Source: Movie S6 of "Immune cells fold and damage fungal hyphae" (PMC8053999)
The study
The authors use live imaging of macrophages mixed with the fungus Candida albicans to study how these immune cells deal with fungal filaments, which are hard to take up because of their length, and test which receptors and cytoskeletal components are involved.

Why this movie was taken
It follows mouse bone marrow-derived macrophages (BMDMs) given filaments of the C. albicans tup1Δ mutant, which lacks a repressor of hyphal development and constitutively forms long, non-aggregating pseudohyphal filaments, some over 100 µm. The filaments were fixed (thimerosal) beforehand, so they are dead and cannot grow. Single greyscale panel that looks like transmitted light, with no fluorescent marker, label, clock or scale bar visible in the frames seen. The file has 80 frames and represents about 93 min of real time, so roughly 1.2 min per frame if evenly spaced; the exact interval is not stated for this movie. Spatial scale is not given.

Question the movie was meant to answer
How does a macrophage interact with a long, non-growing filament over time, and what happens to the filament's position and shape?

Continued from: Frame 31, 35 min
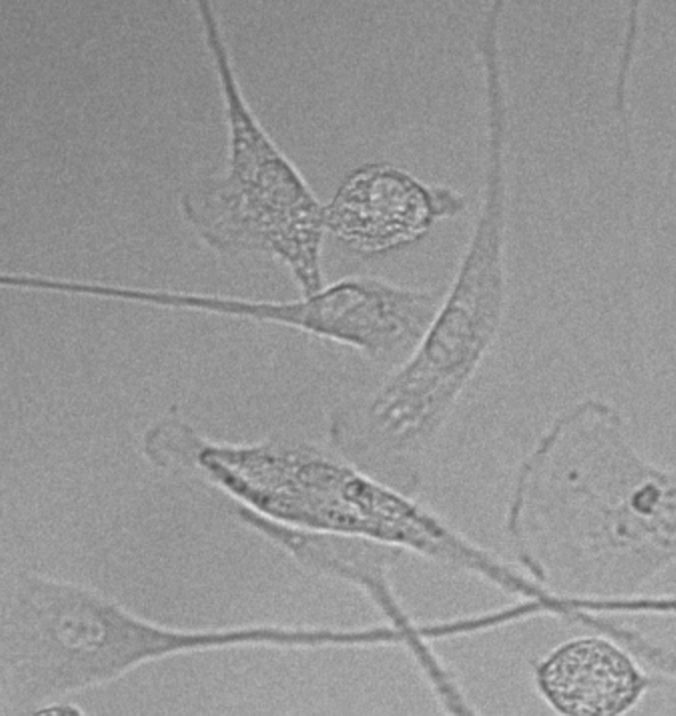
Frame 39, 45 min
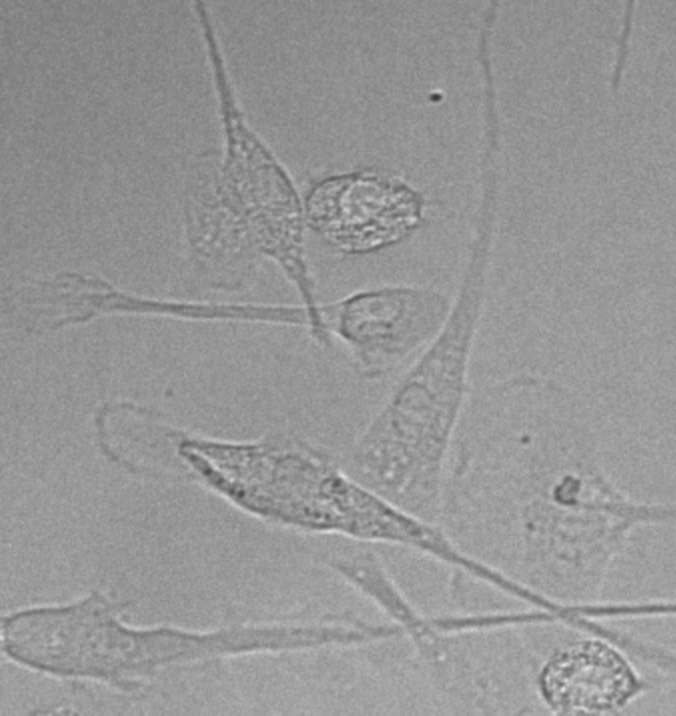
The spindle macrophage now crawls apex-first with the folded filament as cargo. The small lamella noted at 34 min persists and, mostly after 40 min, expands into a broad, very thin sheet ahead of the V's dark apex, supporting my guess that it is the captor's own front. Apex and dark curled structure advance by a similar small distance, reversing the earlier tailward drift, while the rear body tapers into a slimmer tail. Actin polymerisation in the lamella and myosin contraction at the rear would probably produce this.

The V's angle barely changes, so this phase is transport rather than further folding. No bare shaft projects from the cell, consistent with near-complete covering, but transmitted light cannot show whether the cup has sealed.

The neighbour's web beneath the captor narrows and withdraws into a blunt process by 44 min, so it was not helping to hold the filament. The large elongated macrophage advances toward the captor's rear, and other cells also remodel their processes, so motility is general here, not specific to the cell carrying fungus.

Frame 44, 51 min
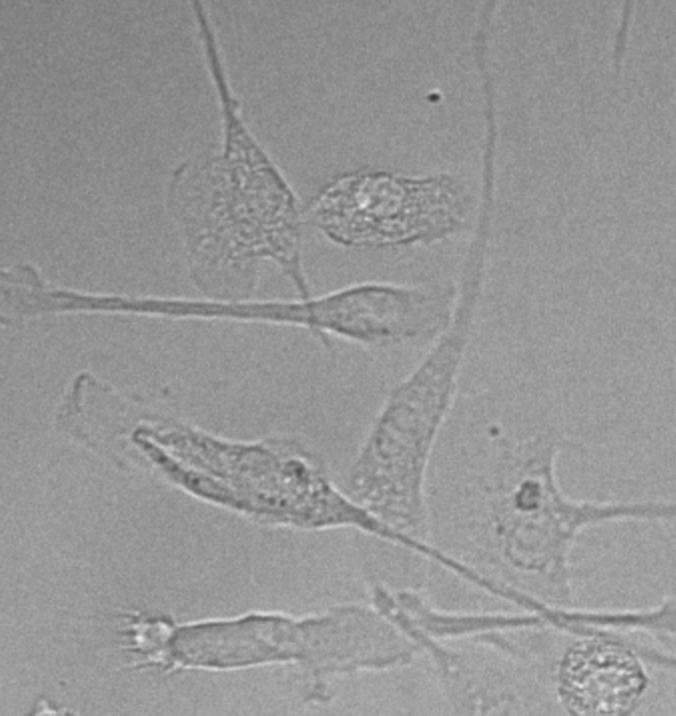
The spindle macrophage keeps crawling apex-first, and its fungal cargo travels with it. The apex and dark curled branch advance by similar distances, about four filament widths in six minutes, faster after about 47 min. The thin front sheet advances too, its edge gathering into a ruffle, while the rear body empties into a narrow tail. Actin-driven protrusion with rear contraction would explain this, and the nearly steady apex-to-branch spacing shows no further folding.

The arm along the lower side now resolves as a double-edged, segmented tube ending in a rounded apex, as expected for a chain of fungal cells. The opposite arm is beaded near the apex and then fades into a granular, uneven margin. It has probably tilted out of focus or passed beneath cytoplasm, so its middle stretch can no longer be followed.

The macrophage below withdraws one end, leaving fine spikes, probably retraction fibres, and broadens at the other, suggesting reversed polarity. The upper rounded macrophage extends a lamella. Neither touches visible filament, so this remodelling needs no such contact.

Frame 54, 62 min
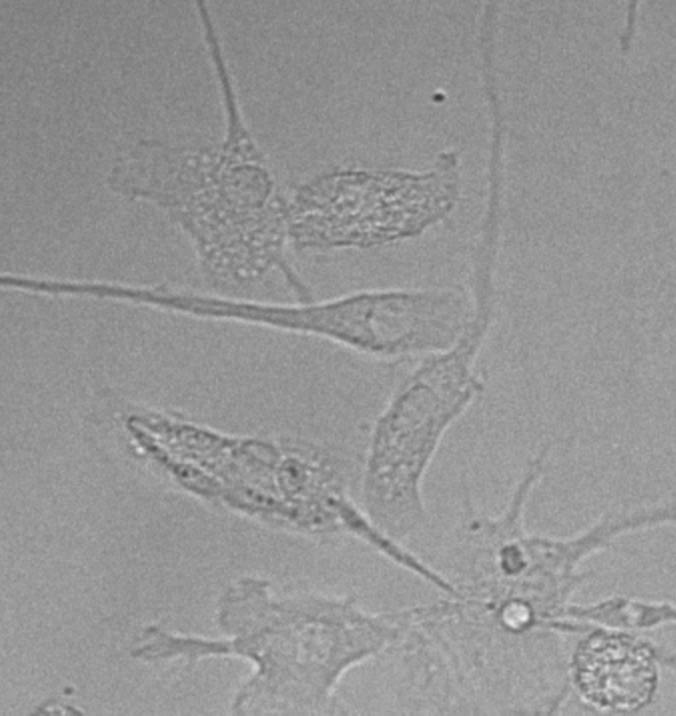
The spindle macrophage has stopped carrying its cargo forward and is instead retracting its rear. The apex gains about one more filament width by 55 min and then holds, and the front sheet fades after that time, so the crawling seen earlier has paused. The long tail thins and loses its distal stretch mostly between 53 and 57 min, then thickens and ends by 62 min as a tapered process still more than half as long as the cell body. Adhesion release and actomyosin contraction would probably do this, returning membrane and cytoplasm to the body, which looks broader and more granular.

The apex and curled branch keep the same spacing, and the two arms still converge at the apex, the upper one crisper again, so the fold neither opens nor closes further.

Nearby, the upper rounded macrophage rounds up by 57 min, then re-spreads with a ruffled end by 62 min. The macrophage below flattens into several lobes while keeping a forked process at its former spiky end, so my reversed-polarity suggestion was too simple.

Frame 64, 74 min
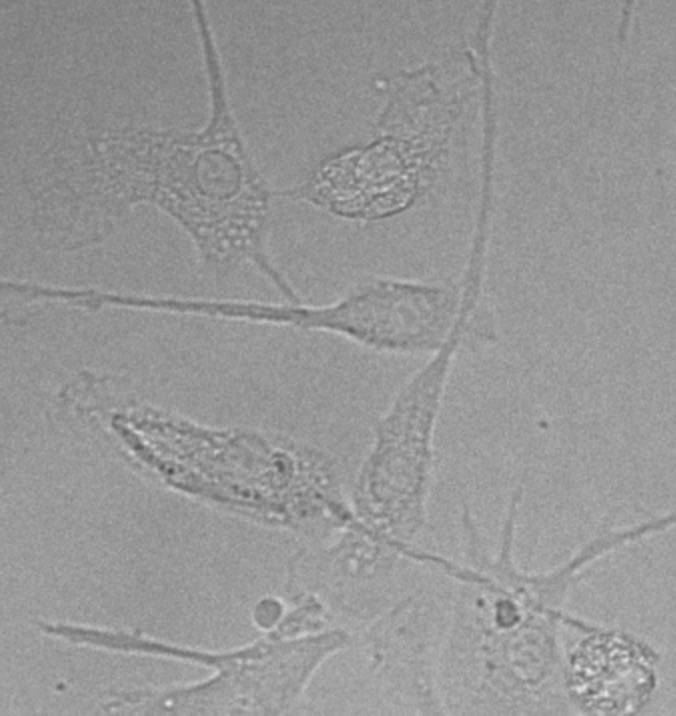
The spindle macrophage protrudes again at its front, carrying its fungal cargo forward only slightly. Its thin sheet reappears ahead of the apex at about 66 min and spreads into a broad, ruffled lamella by 74 min. Branched actin assembly probably drives this, while a rear attachment may restrain the body. The tail thins by about 69–71 min, and a fine strand now runs on from it to the branched and rounded macrophages beyond; part of that strand could belong to those neighbours.

The apex and curled branch keep the same spacing and the V's angle holds, so no further folding or breakage is visible, though complete enclosure remains unproven.

A bright round body, perhaps a fungal cell or debris, reaches the captor's tail tip by about 64–66 min and crosses it by 69 min. It travels toward the macrophage below along a long process continuous with that cell, which bulges, ruffles and shortens. That cell is therefore probably retracting its own rear process and towing the round body. The large elongated macrophage's leading end reaches the captor's tail base, but no cell visibly takes the cargo.

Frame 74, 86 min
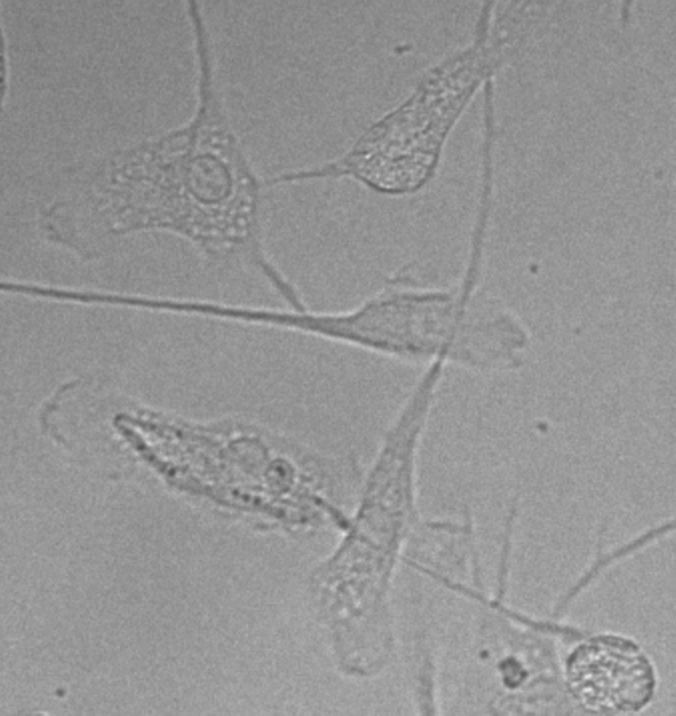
The spindle macrophage holds its folded cargo in place while still protruding ahead of it. Its front lamella smooths into a thin fan with a curled, ruffling edge by 77–78 min and is still present at 86 min, yet the apex, V and dark curled branch hardly move. Actin assembly continues at the front without carrying the body forward. Behind the cell a straight, fine strand runs to the rounded macrophage. If it is the captor's tail it may be under tension and balance the front's traction, but part of it may be the rounded cell's own process. The rounded nucleus lies clearly beside the engulfed branch. Neither further folding nor sealing is visible.

The large elongated macrophage crosses the captor's tail, its granular front advancing first and its nucleus only reaching the tail at about 84–86 min. The cargo stays behind, so this contact is migration past, not transfer.

The macrophage below leaves by about 82 min, with the round body travelling alongside, probably attached. The upper rounded cell elongates along a neighbour's process, and the horizontal spindle cell extends a lamella beneath or over it; neither touches the cargo.

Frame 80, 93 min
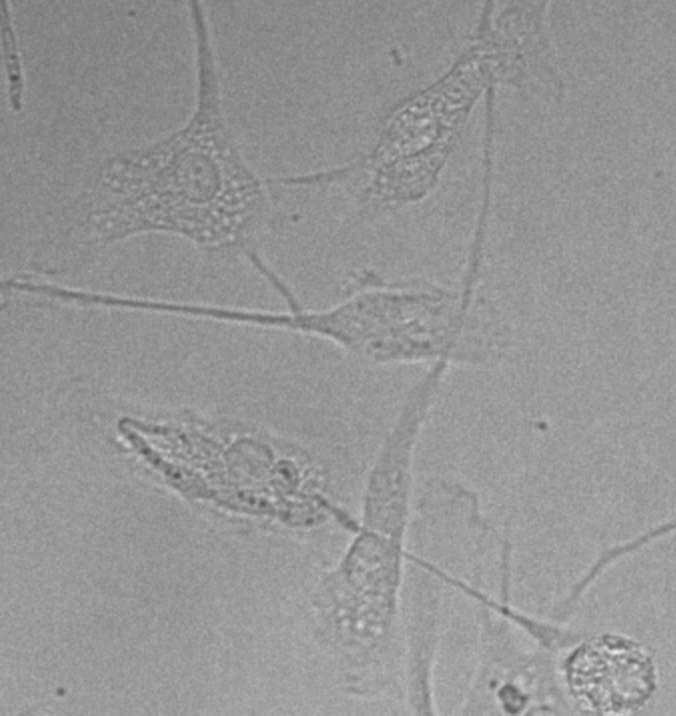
The spindle macrophage ends the movie holding its folded cargo in place. The V, its dark apex and the curled branch shift by no more than the flicker between frames, so no active bending occurs now. The front fan reforms repeatedly, then is only faint by 93 min, so the cell still probes with actin protrusions but gains no ground. The rear strand stays straight and broadens where it meets the rounded macrophage, so it may be anchored there or partly belong to that cell.

A short, dark, beaded segment lies at the tail base. It sits at the same distance from the apex as the filament's free tip did when it was folded down at 25–29 min, so it is probably that tip, still in place within the tail. Whether membrane has sealed over it remains unknown.

The large elongated macrophage brings its nucleus fully past the captor's tail by about 91–93 min. The horizontal spindle cell puts out a side ruffle at 91–92 min and withdraws it.

A dotted, rod-like object enters beside the upper branched cell. It is probably another dead filament, so drift or an unseen macrophage must be moving it. Its dots resemble those along the captor's lower arm.

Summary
A macrophage holding an object longer than itself must coordinate receptor binding, actin-driven membrane extension and, probably, actomyosin force at one cup. The dead filament cannot grow, so it is a passive load. The filament first drifts and rolls, then its free end meets the spindle macrophage at about 2 min. A collar rises by 4 min and takes in the side branch by 8–11 min. The engulfed branch then shows what the cell does with the rod. From 12 to 16 min it slides toward the tail, and the filament between branch and cup lengthens by about as much as the outside shortens, so the cell draws fungus in. After a pause, the outer arm swings over while the engulfed arm stays put: the angle between them falls from about 140° at 21 min to about 15° at 25 min. The cell then pushes the V apex-first into its front and covers the outer arm, and by 29–35 min little or no bare shaft projects. It carries the V forward at about 40–55 min, then holds it almost unchanged to 93 min. Receptors and cytoskeleton were not visible here.

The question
The movie answers most of this. One macrophage captures a pole, extends a cup and draws the filament in (4–16 min), folds it at the cup (21–26 min), lays the outer arm along its own body and covers it (25–29 min). Growth cannot explain this; drift contributed only early. Folding is well supported. The engulfed arm moves as one stiff piece with the branch and its dotted wall. Branch-to-bend plus bend-to-tip stays within about 5% of the same total before, during and after folding. A beaded end at the tail base still lies at the free tip's original distance from the apex at 93 min. The middle of the upper arm becomes indistinct. The force source, breakage at the apex and cup sealing remain unresolved. In other work, actin cuffs form around partly engulfed hyphae (PMC5897098), and actin rings around hypha-containing phagosomes are linked to folding (PMC10581180).

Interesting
The fold may exploit a weak point. The slight angle at 12 min lies within about a tenth of the same distance from the free tip, and from the branch, as the apex does at 25 min. A septal junction could act as a hinge, or that angle could be the first bending. Confidence is moderate. Wall and septum staining with three-dimensional imaging, plus bending isolated filaments, would test this.

The V barely opens after 29 min. Its wall may have yielded or cracked, or the macrophage may hold an elastic filament under tension. I am fairly sure of the persistence, not its cause. Inhibiting myosin or lysing the cell after folding would show whether it springs back; electron microscopy would reveal cracks.

The captor carries its cargo at about 40–55 min, then mostly stalls despite renewed lamellae, while a straight strand links its tail to a rounded macrophage. A rear tether may balance front traction, or the cargo may impede migration; part of the strand may be the neighbour's own. Confidence is moderate for the stall, low for the cause. Laser-cutting the strand, traction microscopy and comparison with unloaded cells would separate these.

